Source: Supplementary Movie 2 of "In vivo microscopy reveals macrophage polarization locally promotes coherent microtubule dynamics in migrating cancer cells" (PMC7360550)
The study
The authors film growing microtubules in human cancer cells inside live mouse tumours, track them by computer, and test how the tumour surroundings, including macrophages, relate to microtubule behaviour.

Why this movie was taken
It is the treated example; Movie 1 shows HT1080 xenograft tumours with no treatment named. HT1080 human fibrosarcoma cells expressing EB3-mApple grow under a dorsal window chamber in a nu/nu mouse given an antibody that blocks the mouse IL10 receptor. EB3-mApple (grey) marks growing microtubule plus ends as moving comets; shrinking or paused ends are not marked. Only some tumour cells carry it. Macrophages are not shown. Left: the recording. Right: apparently the same recording with computed comet positions (dots) and tracks (lines) in yellow to red; the colour code is not stated for this movie. Intravital confocal, single plane; the methods give 0.8 to 2.7 s per frame and 40 to 130 s per movie. This movie's exact timing and scale are not given.

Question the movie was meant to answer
How are microtubule growth tracks directed within a tumour cell, relative to each other and to the cell's long axis, under this treatment?

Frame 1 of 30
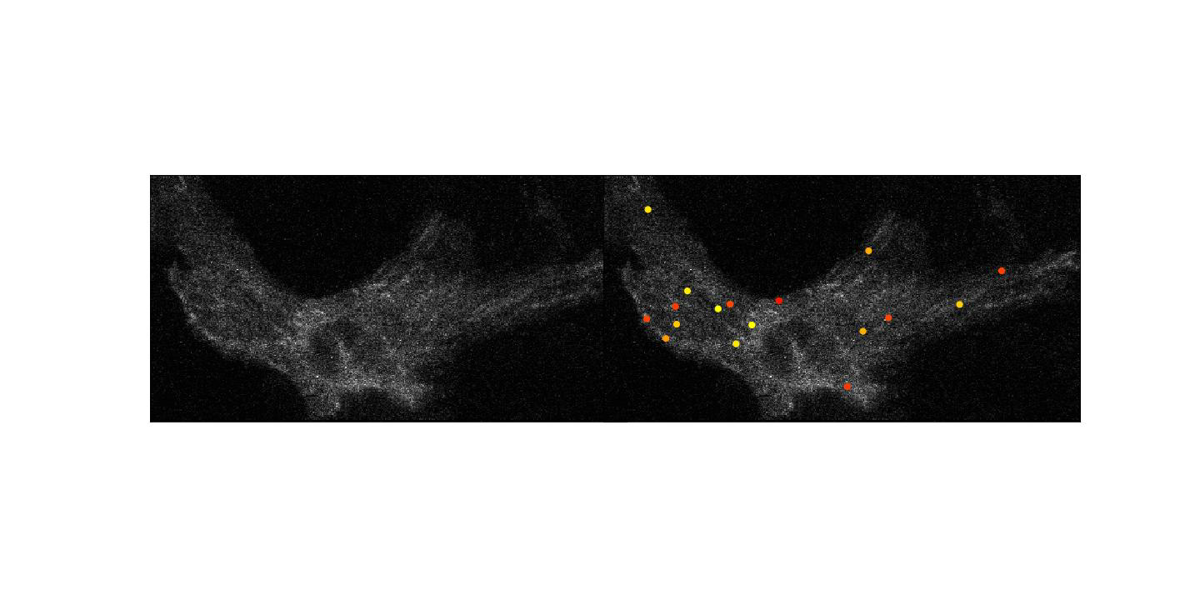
Microtubules in this HT1080 fibrosarcoma cell are growing inside a living tumour, and EB3-mApple reports where. EB proteins bind the GTP-tubulin-rich cap of a growing plus end and leave as GTP is hydrolysed, so each end carries a comet only while it elongates. In cultured mesenchymal cells, many microtubules radiate from a centrosome or Golgi near the nucleus, and in elongated cells they tend to align with the long axis, supporting transport and polarised protrusion. The antibody blocks mouse IL10 receptor, so it probably reaches these human cells indirectly, by changing how host cells such as macrophages signal to them. The test is whether growth stays aligned under that block.

The labelled cell, or possibly closely apposed cells, is spread into several arms: a broad lobe, a short spur and a long, narrow extension. Rounded EB3-poor areas in the middle are probably nucleus, and the brighter patch beside them may be an organising centre, though thicker cytoplasm could look the same. Faint EB3 streaks already run lengthwise in the narrow extension. The tracker marks about 17 growing ends, many in the broad lobe and few in the extension. With no tracks drawn yet, their growth directions are unknown.

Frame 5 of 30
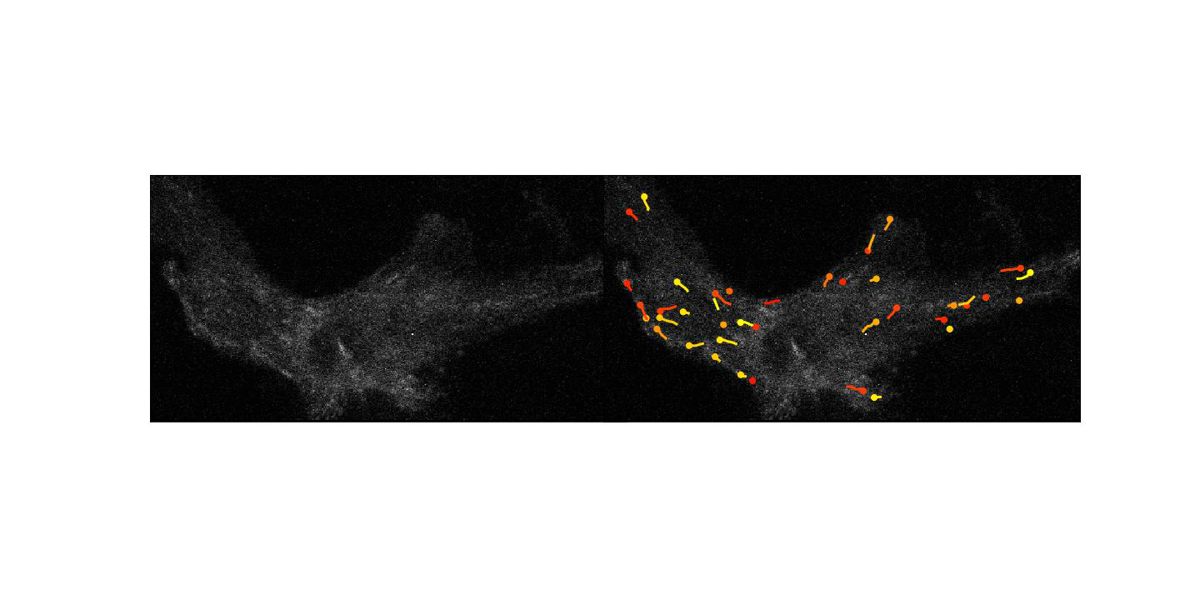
Microtubules are growing mainly outward, from the middle of the cell into each arm. Comets in the broad lobe advance toward its far margin, those in the spur toward its tip, and most in the narrow extension along its length. Growth on opposite sides of the nuclear region therefore points in opposite directions, yet stays roughly parallel within each arm. This fits minus ends anchored centrally and supports a central organising region, without showing whether it is centrosome or Golgi. The cell outline barely moves, so the tracks reflect polymer growth rather than cell drift.

Alignment is not perfect: lobe tracks fan out, and one short track in the lower protrusion points inward. Several comets, including one in the spur, vanish in the last step; those ends may have paused, begun shrinking or left the focal plane. Another end is then detected at the base of the spur comet's path, possibly a second microtubule using the same route. Marked ends double, from 17 to about 36, but almost none is lost in the first three steps, as expected if the tracker shows only comets it can follow for several frames. The rise is therefore probably a start-up effect of tracking rather than faster nucleation.

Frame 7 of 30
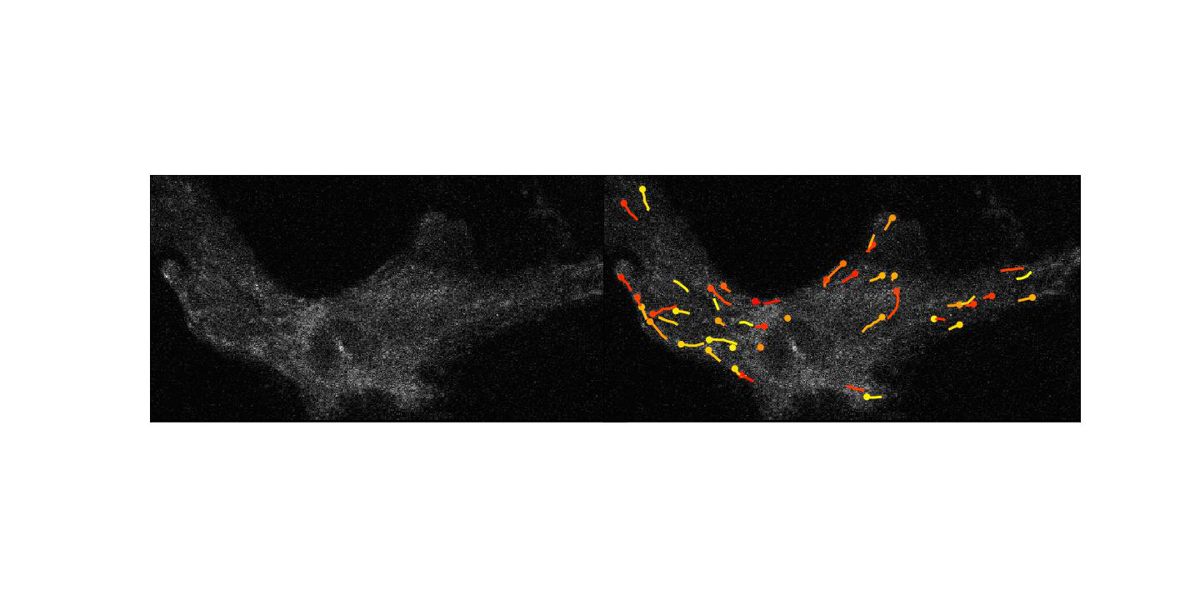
Growing microtubules keep elongating outward, but several now follow the cell's edges. Along the broad lobe's outer margin, four comets advance nearly nose to tail parallel to the membrane, and another runs straight along the concave margin into the spur. A second end starts at the base of that path, and the trailing end in the spur moves up the earlier track, strengthening the shared-route idea. Probably the cortex deflects the ends, or existing microtubules or actin bundles guide them; neither is labelled here.

Alignment has exceptions. One microtubule beside the extension's base curves from the long axis toward the spur, suggesting the local arm shape can redirect growth. The lower protrusion's inward comet keeps advancing, so it is a real reversed end, and another near the bright patch briefly moves toward the nuclear region. Some minus ends may therefore lie outside the centre.

Two comets far along the extension and several in the lobe disappear before reaching the cell edge, while new ends appear near the nucleus: growth is turning over.

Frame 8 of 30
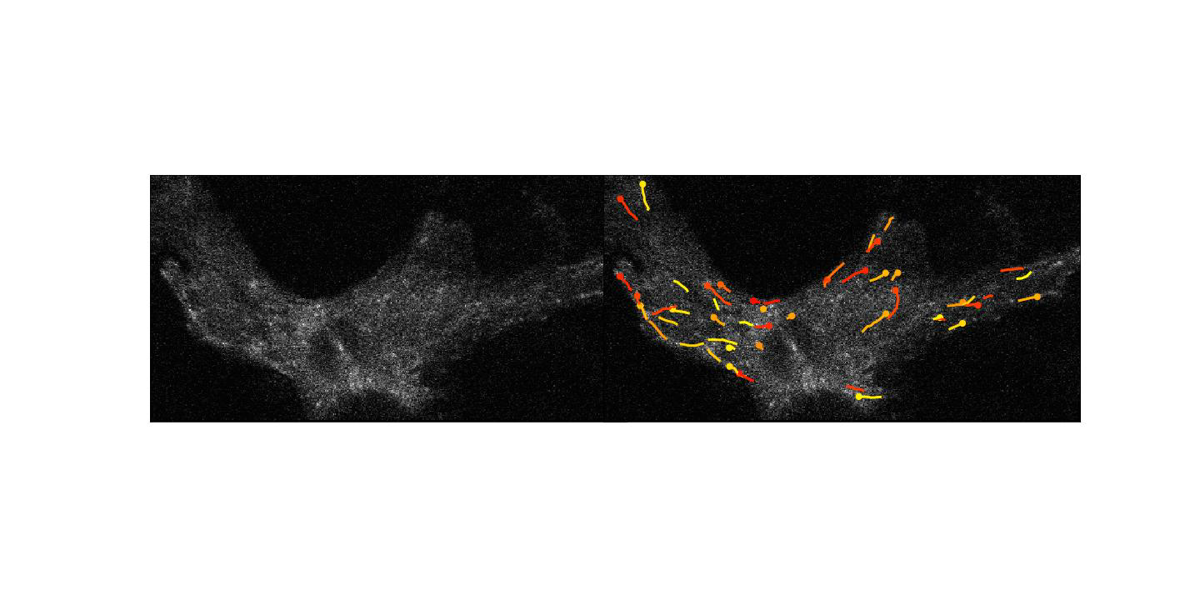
Growth is turning over unevenly: about eight marked ends disappear, while only one or two clearly new ones appear. Losses cluster in the broad lobe, including the last comet of the edge-following file. The spur's leading end vanishes at its tip, where contact with the cortex could trigger catastrophe, but another is lost back along the spur's margin and others inside the lobe, so edge contact cannot explain all of them. Pausing, leaving the focal plane or missed detection also remain possible.

Surviving microtubules mostly hold their course. Three ends still line the lobe margin but barely advance, perhaps slowed by the cortex, whereas one at the spur's base makes a much longer step outward. Ends in the extension continue outward along its axis. The inward-growing end in the lower protrusion advances again, and so does the one heading toward the nuclear region, so that reversal was not as brief as I suggested. Mixed polarity therefore persists within a largely outward pattern.

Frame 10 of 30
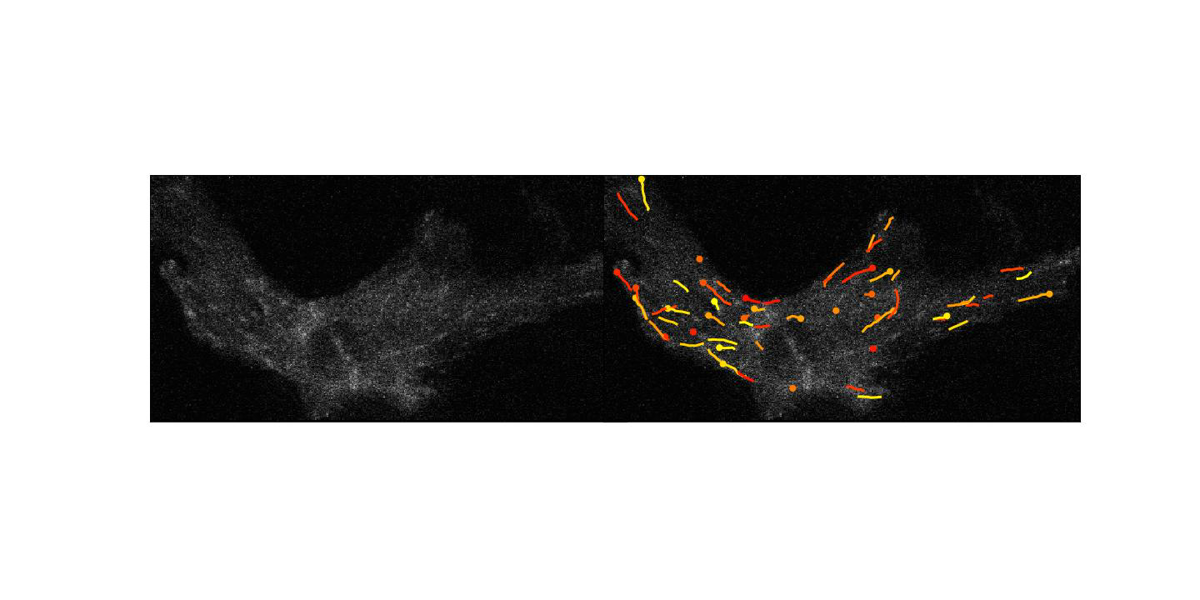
New growing ends now replace those that stop, so the heavy net loss of the last interval has not continued. About ten ends appear, several near the nuclear region and others inside the broad lobe, but most have no path yet and so no readable direction. One new end sits where the lobe's edge-following tracks began, while three ends ahead still advance along that margin. This strengthens the idea of a repeatedly used route, probably guided by cortex or existing polymer.

Losses shift to the arms: several ends vanish in the extension, and the last in the spur, leaving one end advancing far along the extension. The lower protrusion's inward end and the curved end near the extension's base also disappear, so mixed polarity is now less evident.

The end that had been heading from the edge of the bright patch toward the nuclear region is lost as well. A separate end, which arose beside that patch, passes alongside the nuclear region toward the extension side, consistent with outward growth from an organising centre there.

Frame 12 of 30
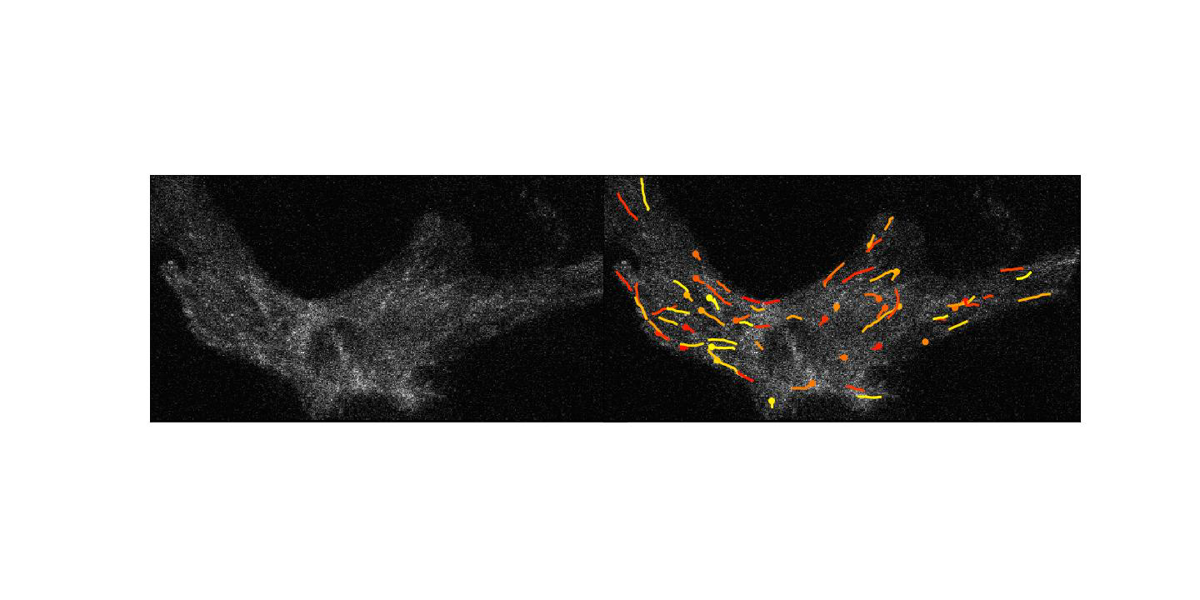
Growth is again balanced by loss, with ends still leaving the arms while others start nearer the cell's middle. The leading ends in the far extension, at the spur's base and at several points on the lobe margin vanish, while new ones appear beside the nuclear region, inside the lobe and at the extension's base. The spur also gains an end where its earlier tracks began, and another runs on from an earlier track near the lobe's lower edge. This fits reuse of existing routes, perhaps along older microtubules.

Direction remains arm-specific. Lobe ends take short steps outward, while ends on the other side of the nuclear region head toward the spur or the extension. One microtubule there bends from its first course toward the extension, and another crosses beneath the nuclear region toward the lower protrusion.

Mixed polarity has not faded, as I suggested: in the short process below the nuclear region, a new end takes one step inward, so its minus end may lie peripherally, though one step is weak evidence.

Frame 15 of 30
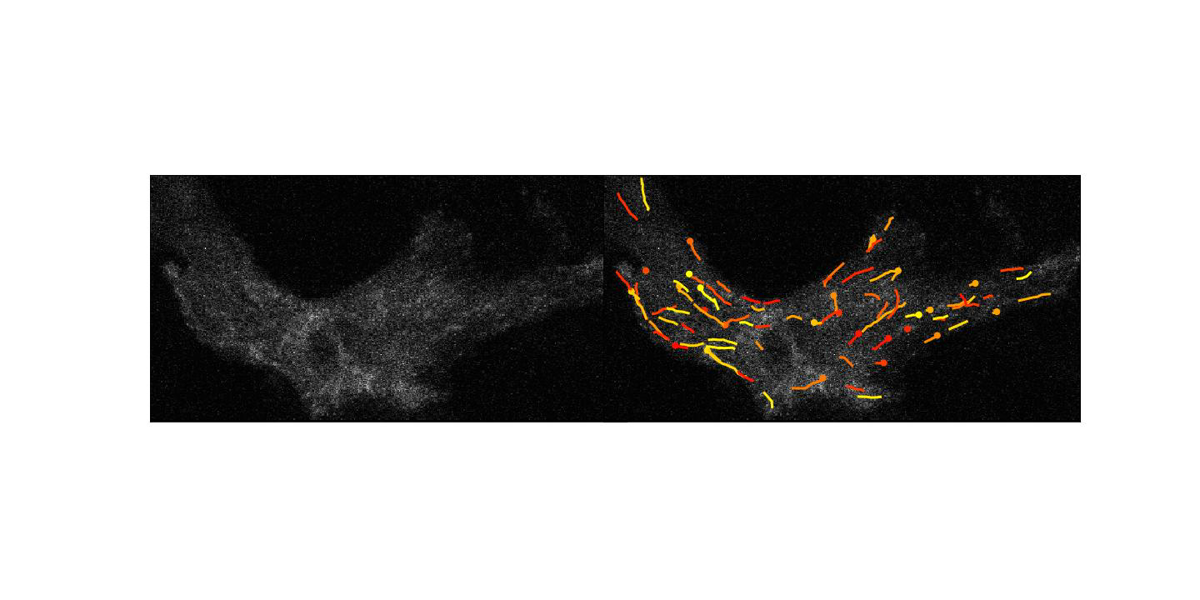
Microtubule growth now refills the long extension. Where few ends were marked there, about six now grow in its base and middle. Those with readable paths step outward, nearly parallel to its axis, and two beside the nuclear region head the same way. This repopulation by similarly oriented ends fits renewed growth from the centre, or rescue of shortened microtubules along the extension. EB3 cannot separate these, because shrinking polymer is unmarked.

Elsewhere growth continues mostly within each arm's direction: one end extends along the lobe's concave side, others move toward its outer margin, and a new end appears on the margin's established route. Several ends inside the lobe disappear, though missed detection is possible.

The inward-growing end in the short lower process advances farther toward the cell body before vanishing, so the single step I called weak was real growth. A second end, on the extension side of the nuclear region, takes short steps back toward the bright patch. Mixed polarity therefore persists locally, while the extension's growth is largely aligned and outward.

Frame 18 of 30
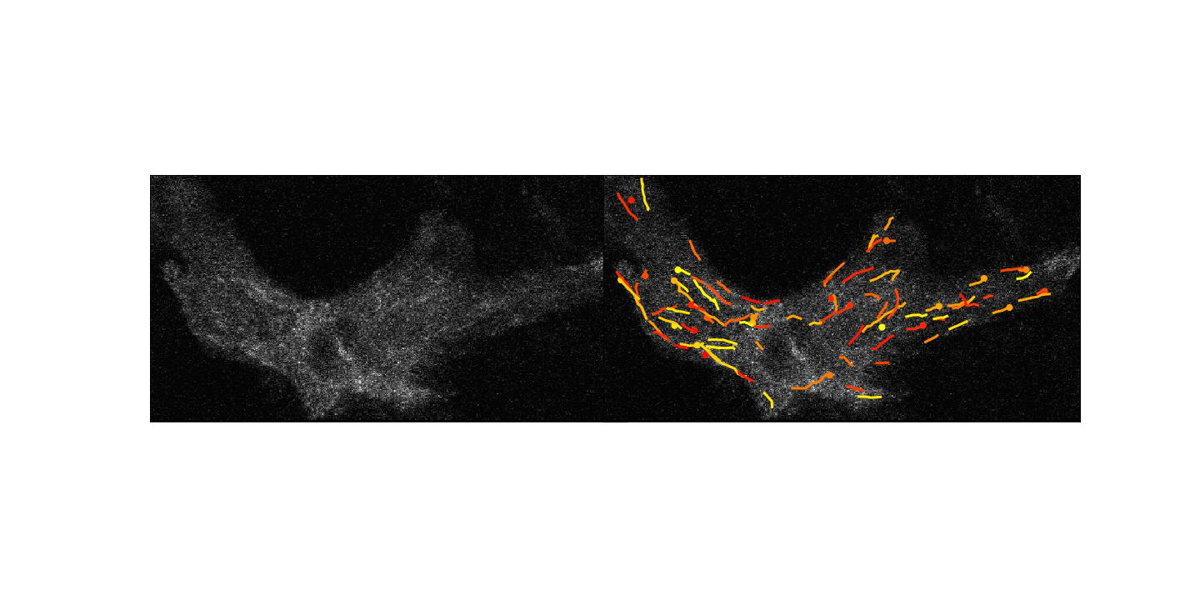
Growth now reaches far down the extension, but probably not because the ends that refilled its base have travelled there. Two distal ends appear suddenly, much farther ahead than a normal step would carry the mid-extension ends, then edge outward beside earlier tracks. Local rescue of existing microtubules along a shared bundle would explain this, as could ends entering the focal plane. The two leading mid-extension ends meanwhile advance in parallel along the axis, so alignment here persists.

Nearer the nuclear region, several ends heading toward the extension disappear, while new ones arise beside the bright patch and inside the lobe, keeping overall growth roughly balanced. An end on the lobe's margin continues along its established route, and others inside creep outward.

The spur shows an exception: its outward end vanishes, and a new one on the opposite side takes one step across the arm. One step is too little to show lasting misalignment.

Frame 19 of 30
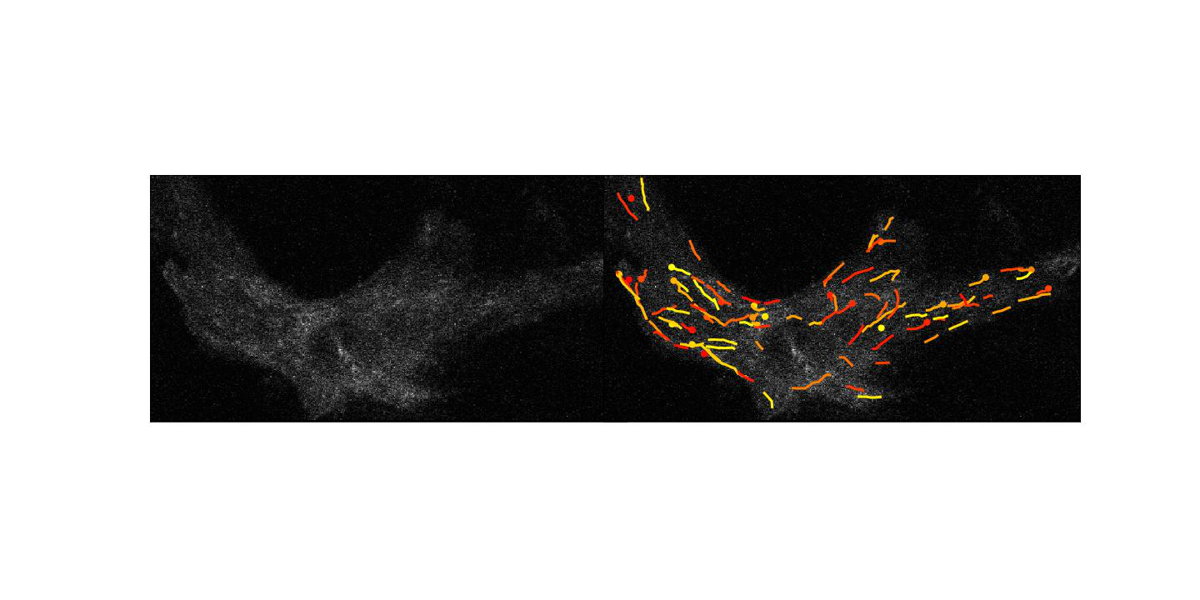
Microtubule growth continues almost unchanged over this single step, with most surviving ends adding a short length along their existing paths. The distal pair edges toward the extension's tip, the mid-extension ends follow parallel to its axis, and an end on the lobe margin keeps tracing the cell edge. Alignment within those arms therefore outlasts the turnover of individual ends.

The spur's crosswise end takes a second step in the same direction, so it is more likely a genuinely misaligned microtubule than a tracking error. Its target is the arm's opposite side, suggesting that this short, broad process constrains growth less than the narrow extension.

Two new ends appear by the bright patch near the nuclear region, again favouring an organising centre there, while one end in the extension and another beneath the nuclear region vanish. The whole picture dims together, including the space outside the cell, so this is probably not a loss of EB3 from microtubules, and two scattered losses do not show a coordinated arrest.

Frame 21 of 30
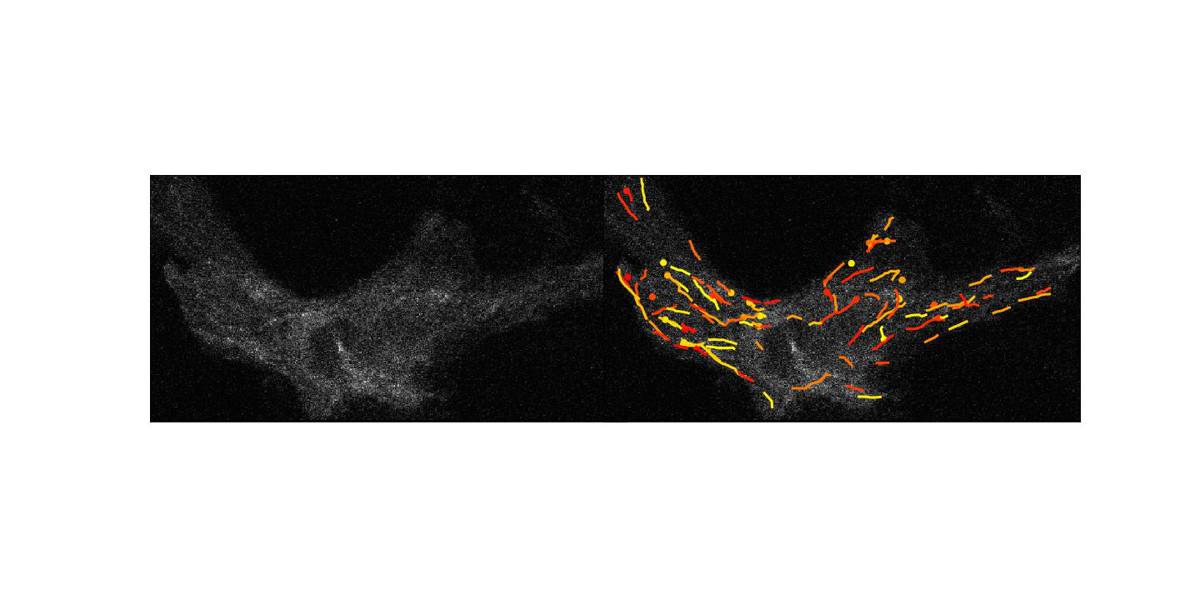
Growth has stopped being marked in the far extension. Its three leading ends, and a fourth nearer the middle, are still detected halfway through the interval and then vanish together. Two ends remain in the proximal half: one that appeared recently and barely moves, and an older one that keeps advancing outward. Near-simultaneous loss could mean shared catastrophe along the extension. A local focal shift is also possible, though the extension keeps its usual share of the cell's EB3 signal.

Around the bright patch the microtubules keep growing. Ends that appeared there now have readable paths, and at least two step into the lobe, strengthening the case for an organising centre. The lobe's interior ends and one in its upper arm advance lengthwise; the leading margin end vanishes at the lobe's corner, a plausible site of cortical catastrophe, while another beside it stalls.

Misalignment persists at the arm bases and in the spur. The crosswise end has now crossed the spur to its opposite edge. A second, separate end has started behind it and barely moves, so its direction is not yet clear. One end at the extension's base takes a single step across the long axis, which is weak evidence.

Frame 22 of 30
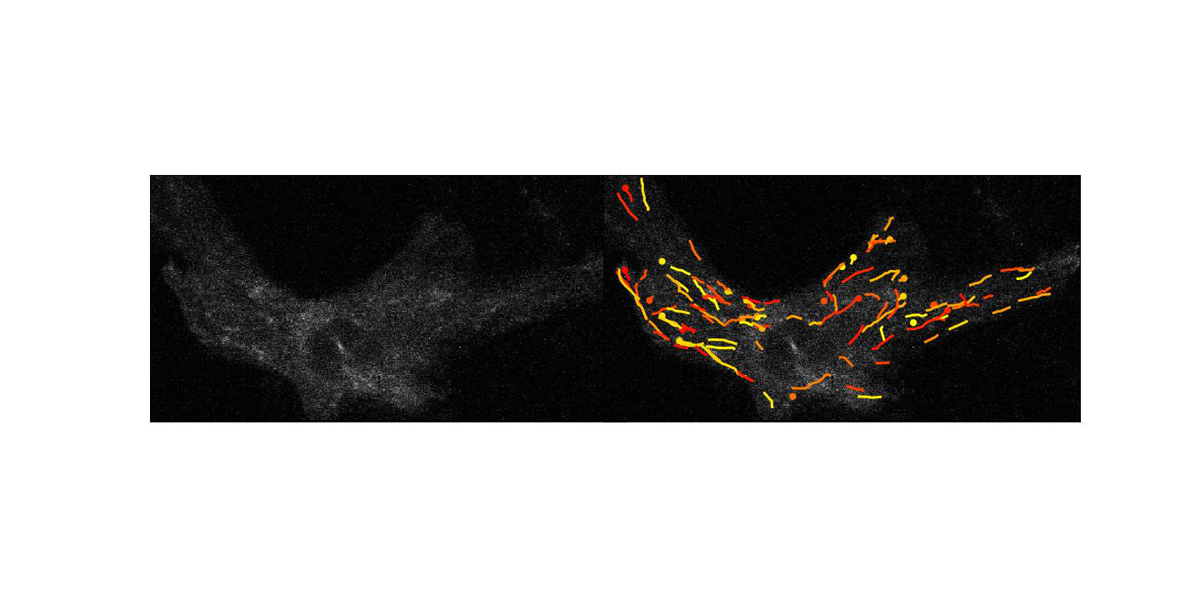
Microtubule growth continues along established directions, with most new ends appearing at the arm bases. Growth around the bright patch is sustained: about four ends stay marked there, one stepping into the lobe, two barely moving and one edging toward the nuclear region. Only a couple of ends inside the lobe disappear.

On the spur's concave side, one end takes a short step toward the tip and another appears just behind it, where earlier ends also ran. This again fits a reused route, probably guided by cortex or older polymer. The crosswise spur end vanishes once it has reached the opposite edge, so that misaligned growth did not persist; the separate end behind it is still marked but has hardly moved. The far extension stays unmarked despite new ends near its base. The lobe's margin end creeps onward, so it had slowed rather than stopped.

A bright streak between the EB3-poor areas stays in place and untracked. It is therefore not an advancing comet; it may be cytoplasm squeezed beside a folded nucleus or between two nuclei.

